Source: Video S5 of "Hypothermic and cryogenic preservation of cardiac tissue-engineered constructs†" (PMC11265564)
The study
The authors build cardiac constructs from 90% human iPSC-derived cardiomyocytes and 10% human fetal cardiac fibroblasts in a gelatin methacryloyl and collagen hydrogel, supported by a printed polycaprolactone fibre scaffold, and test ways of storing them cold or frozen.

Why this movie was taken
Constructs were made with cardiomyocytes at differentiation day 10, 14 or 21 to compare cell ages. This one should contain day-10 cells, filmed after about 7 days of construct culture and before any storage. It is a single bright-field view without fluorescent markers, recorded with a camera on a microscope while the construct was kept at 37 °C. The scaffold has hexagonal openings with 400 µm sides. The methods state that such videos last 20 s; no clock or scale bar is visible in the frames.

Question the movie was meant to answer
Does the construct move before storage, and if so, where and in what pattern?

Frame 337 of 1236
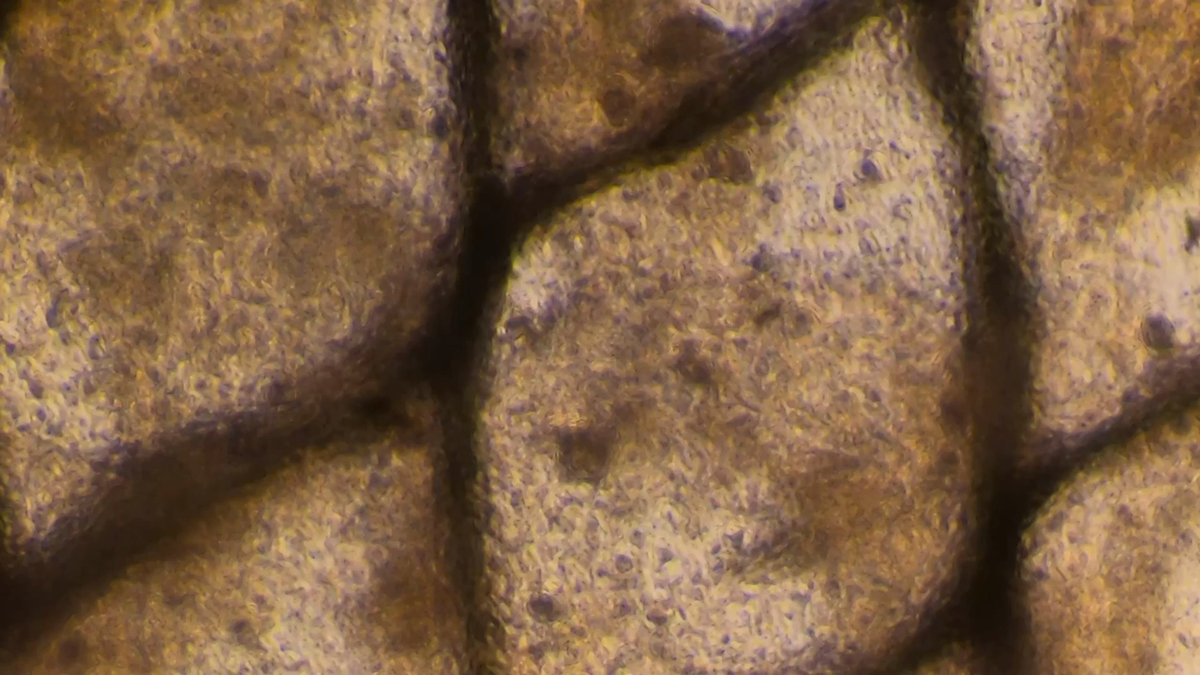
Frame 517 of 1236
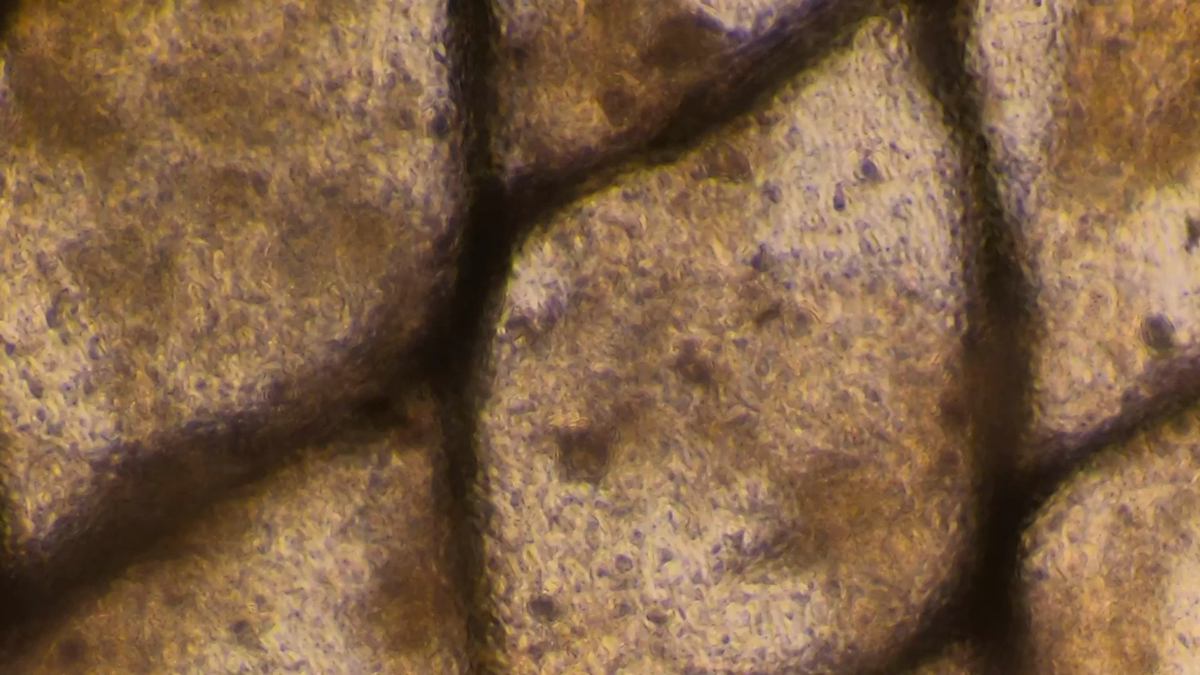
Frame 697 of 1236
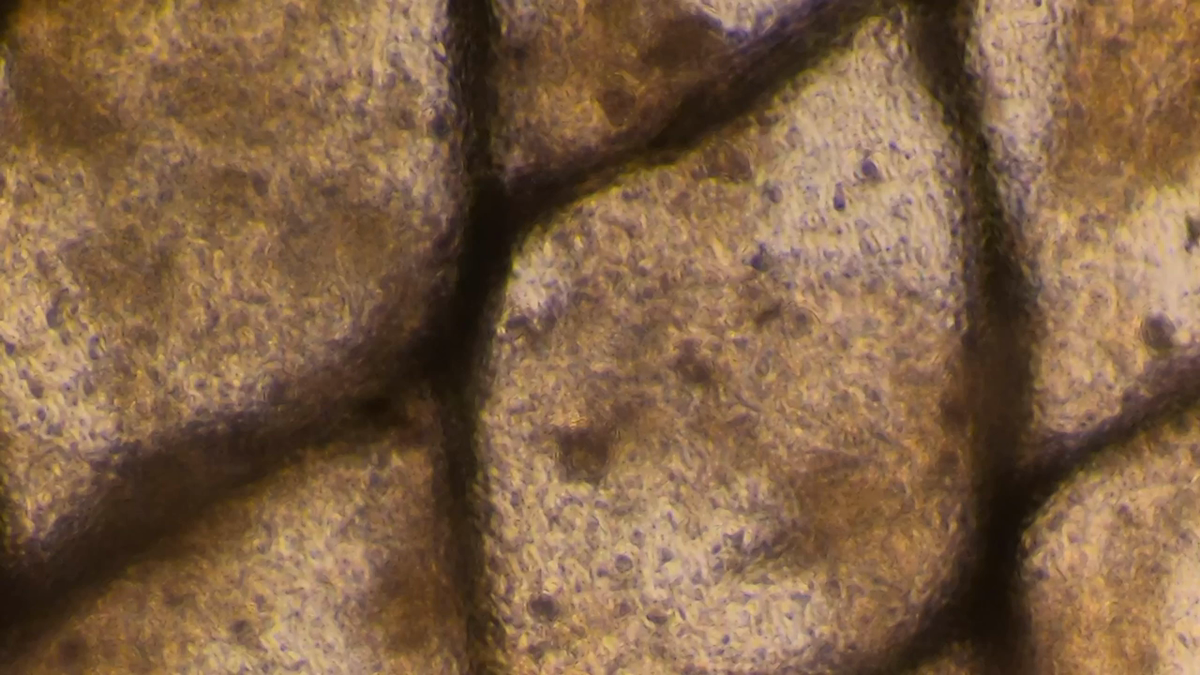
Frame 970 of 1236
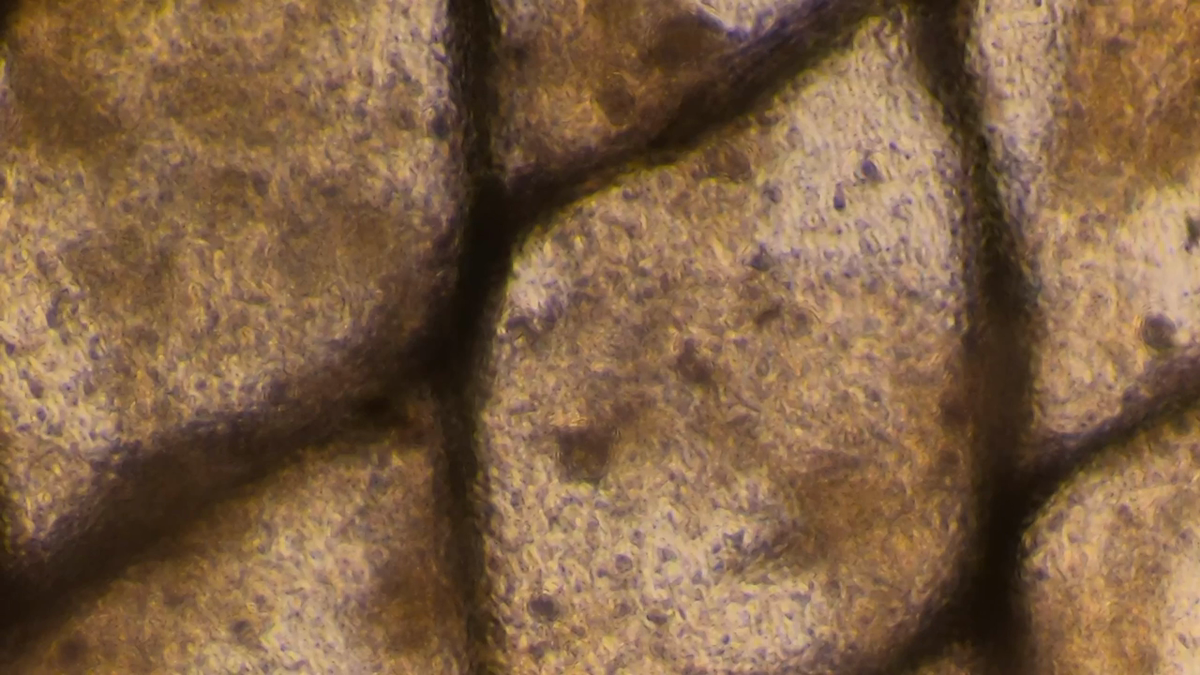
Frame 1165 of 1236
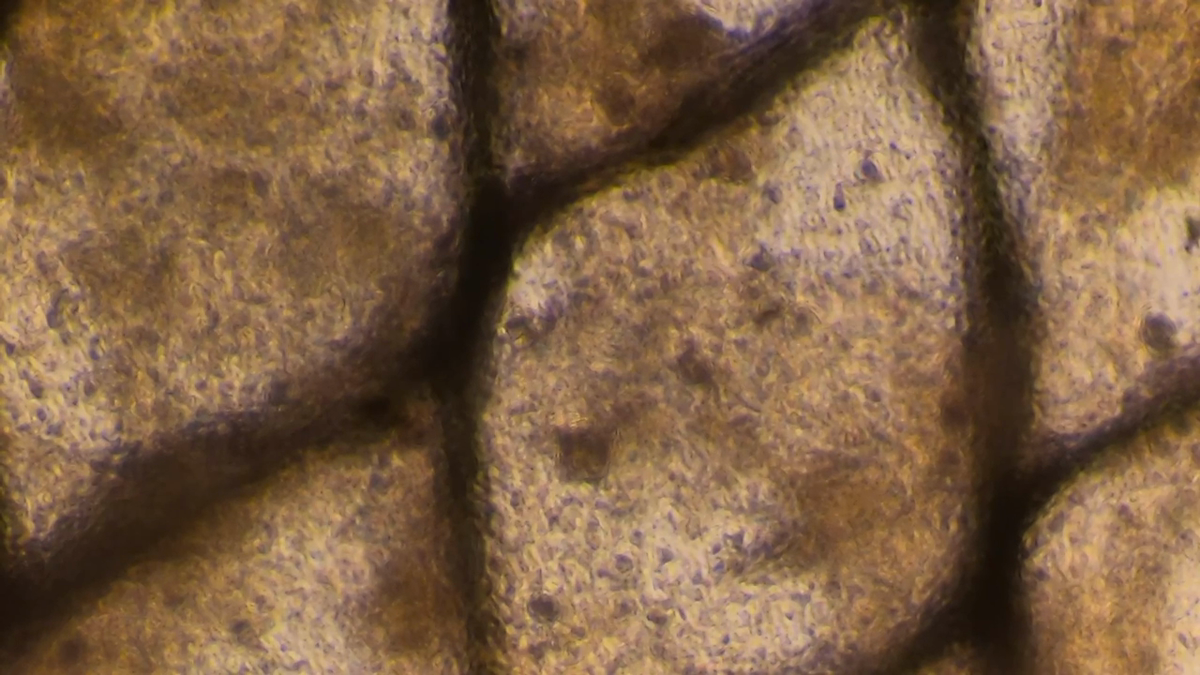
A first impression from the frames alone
Early beats reset the rhythm and have no compensatory pause. The kymograph shows three early beats, peaking near frames 470, 637 and 898, about 74, 65 and 71 frames after the previous beat (about 1.1-1.2 s if the movie lasts 20 s). The opening rhythm was about 110 frames. The interval after each early beat is about 95-102 frames, neither lengthened nor a full compensatory pause. In cardiac rhythm analysis, an extra beat that leaves the next interval uncompensated has usually reset the pacemaker, or arose within it. Three similarly short intervals also suggest a repeatable source, such as a second focus or modulation by a neighbouring patch, rather than random jitter. Three events are too few to decide.

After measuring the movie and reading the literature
Early beats in heart tissue without following pause
In one patch of lab-grown human heart tissue, three early beats out of thirteen were each followed by an ordinary interval instead of a long pause, which a single irregular pacemaker or an unseen reset would both produce; a separate patch in the same view kept its own clock and did not directly set off the early beats.

The test that would decide the mechanism, a premature stimulus or minutes of voltage recording, cannot be run on this film. What can be said concerns one patch, thirteen contractions and three early beats.

The left opening contracts as one patch. Its rhythm opens at about 110 frames, roughly 1.8 s if the file lasts 20 s. Three beats then come after 74, 66 and 71 frames, followed by ordinary intervals of 102, 94 and 100. The observation is correct, 3 of 3. The early beats are of ordinary size and length, and compression, settling or repeated frames do not explain them. A late last beat, after 135 frames, was not listed.

Does the missing pause show a reset by a second focus? A compensatory pause needs a main clock that keeps its phase through the extra beat; a single jittering pacemaker never makes one. Shuffling the patch's own intervals predicts a following interval of 100.6 frames; 98.6 was seen. In simulation this test detects full compensation 97% of the time, but tells reset from jitter only 3% of the time. Protected, fully compensated rhythm is therefore excluded; 'reset' and 'arose within' remain inseparable. I prefer one irregular local pacemaker because nothing more is needed.

A second rhythm is in view: a small patch in the upper middle opening, beating every 143-165 frames. It does not directly trigger the early beats, which begin 58-96 frames after its last onset, 3 of 3. Weaker influences are open both ways. Left intervals are longer when it fires within them, depending on cutoff (p about 0.04 or 0.21), and its own cycle is slightly shorter when an early beat falls inside (p = 0.11). A different start site within the left patch is also open: plane-fit slopes separate the early beats, regional delays do not.

In 1 of 5 other movies, s008, a corner patch shows one early beat, 103-63-105 frames, again without a pause. Movies s007 and s002 are regular where measurable; s009 is only partly measurable and s005 not at all. Both irregular patches have intervals near two, three and four multiples of 33-35 frames, which could mean changing exit block, but the test was post hoc and weakens with a heavy-tailed null.

The paper reports cluster-like contractions before preservation and irregular beating later in day-14 constructs; the text and figures examined plot no intervals. Phase resetting and shifting leading sites are known in cultured heart cells. This is an ordinary new example.

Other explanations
1. Unseen second focus, inside the patch or off-frame, resetting it: about 15%. FOR: plane-fit y slopes 0.14-0.21 for 3 of 3 early beats against -0.05 to 0.13 for 8 of 8 ordinary ones (slope chosen afterwards). AGAINST: regional delays inconsistent (bottom right minus top left -1.7, 2.5, 2.1 early; -3.8 to 1.3 ordinary). Unresolved at 3-frame sampling.
2. Visible neighbour directly triggers the early beats: about 2%. AGAINST, 3 of 3: they start 77, 96 and 58 frames after its last onset; relative phases scattered (R = 0.02, 0.15).
3. Neighbour modulates the left rhythm (modulated parasystole): about 10%. FOR: left intervals with a neighbour onset more than 15 frames in are 26 frames longer; p about 0.045 with a length-bias null. AGAINST: post hoc cutoff; p = 0.21 at cutoffs 0-10; exceptions 95 and 108. The reverse effect: neighbour intervals containing an early beat are 9 frames shorter (3 against 4, p = 0.11), not significant, so full independence is not proven either.
4. Variable exit block from a faster source: about 10% (novel case).
5. Editing or compression artefact: under 2%; the second patch runs continuously through all three early beats.

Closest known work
Nearest: PMC12900431 (opened, passages): phase response curves of spontaneously beating hiPSC-cardiomyocyte spheroids, and modulated parasystole. Same: extra activation shifts later beats and the cycle is re-established. Differs: imposed light stimuli, voltage imaging, about an hour per spheroid.
PMC9541716 (opened, passages): murine monolayers with beat-rate variability and abrupt changes of leading site. Differs: murine, 2D, electrodes.
PMC6773847 (opened, passages): unpaced hiPSC clusters, mean interval CV 0.030; the left patch here is more variable (0.20), but over only 12 intervals.
PMC6403385 (opened, passages): Poincare plots of hiPSC aggregates, median interval 1.4 s; outlying intervals filtered out.
PMC8178324 and PMC3123623: found, not opened.
LEFT AS NEW: only the description of 3 uncompensated early beats beside a differently paced patch in one scaffold construct.

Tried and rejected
Two-class intervals: not needed (p = 0.19). Serial correlation: none. Neighbour as direct trigger: rejected, 3 of 3. Neighbour modulation: cutoff-dependent. Early beats changing the neighbour: p = 0.11. Distinct onset map for early beats: slope suggestive, regional delays inconsistent. Telling reset from jitter: no power (3%). Source separation of the upper patch: unclean, replaced by regression and template projection. A 60-frame rhythm at the top of s008, in step with the 60-frame refresh seen in the main movie: not used. Other small moving spots in the main movie: slow drift, no fast rhythm. Second search of s005 for beats: none found.

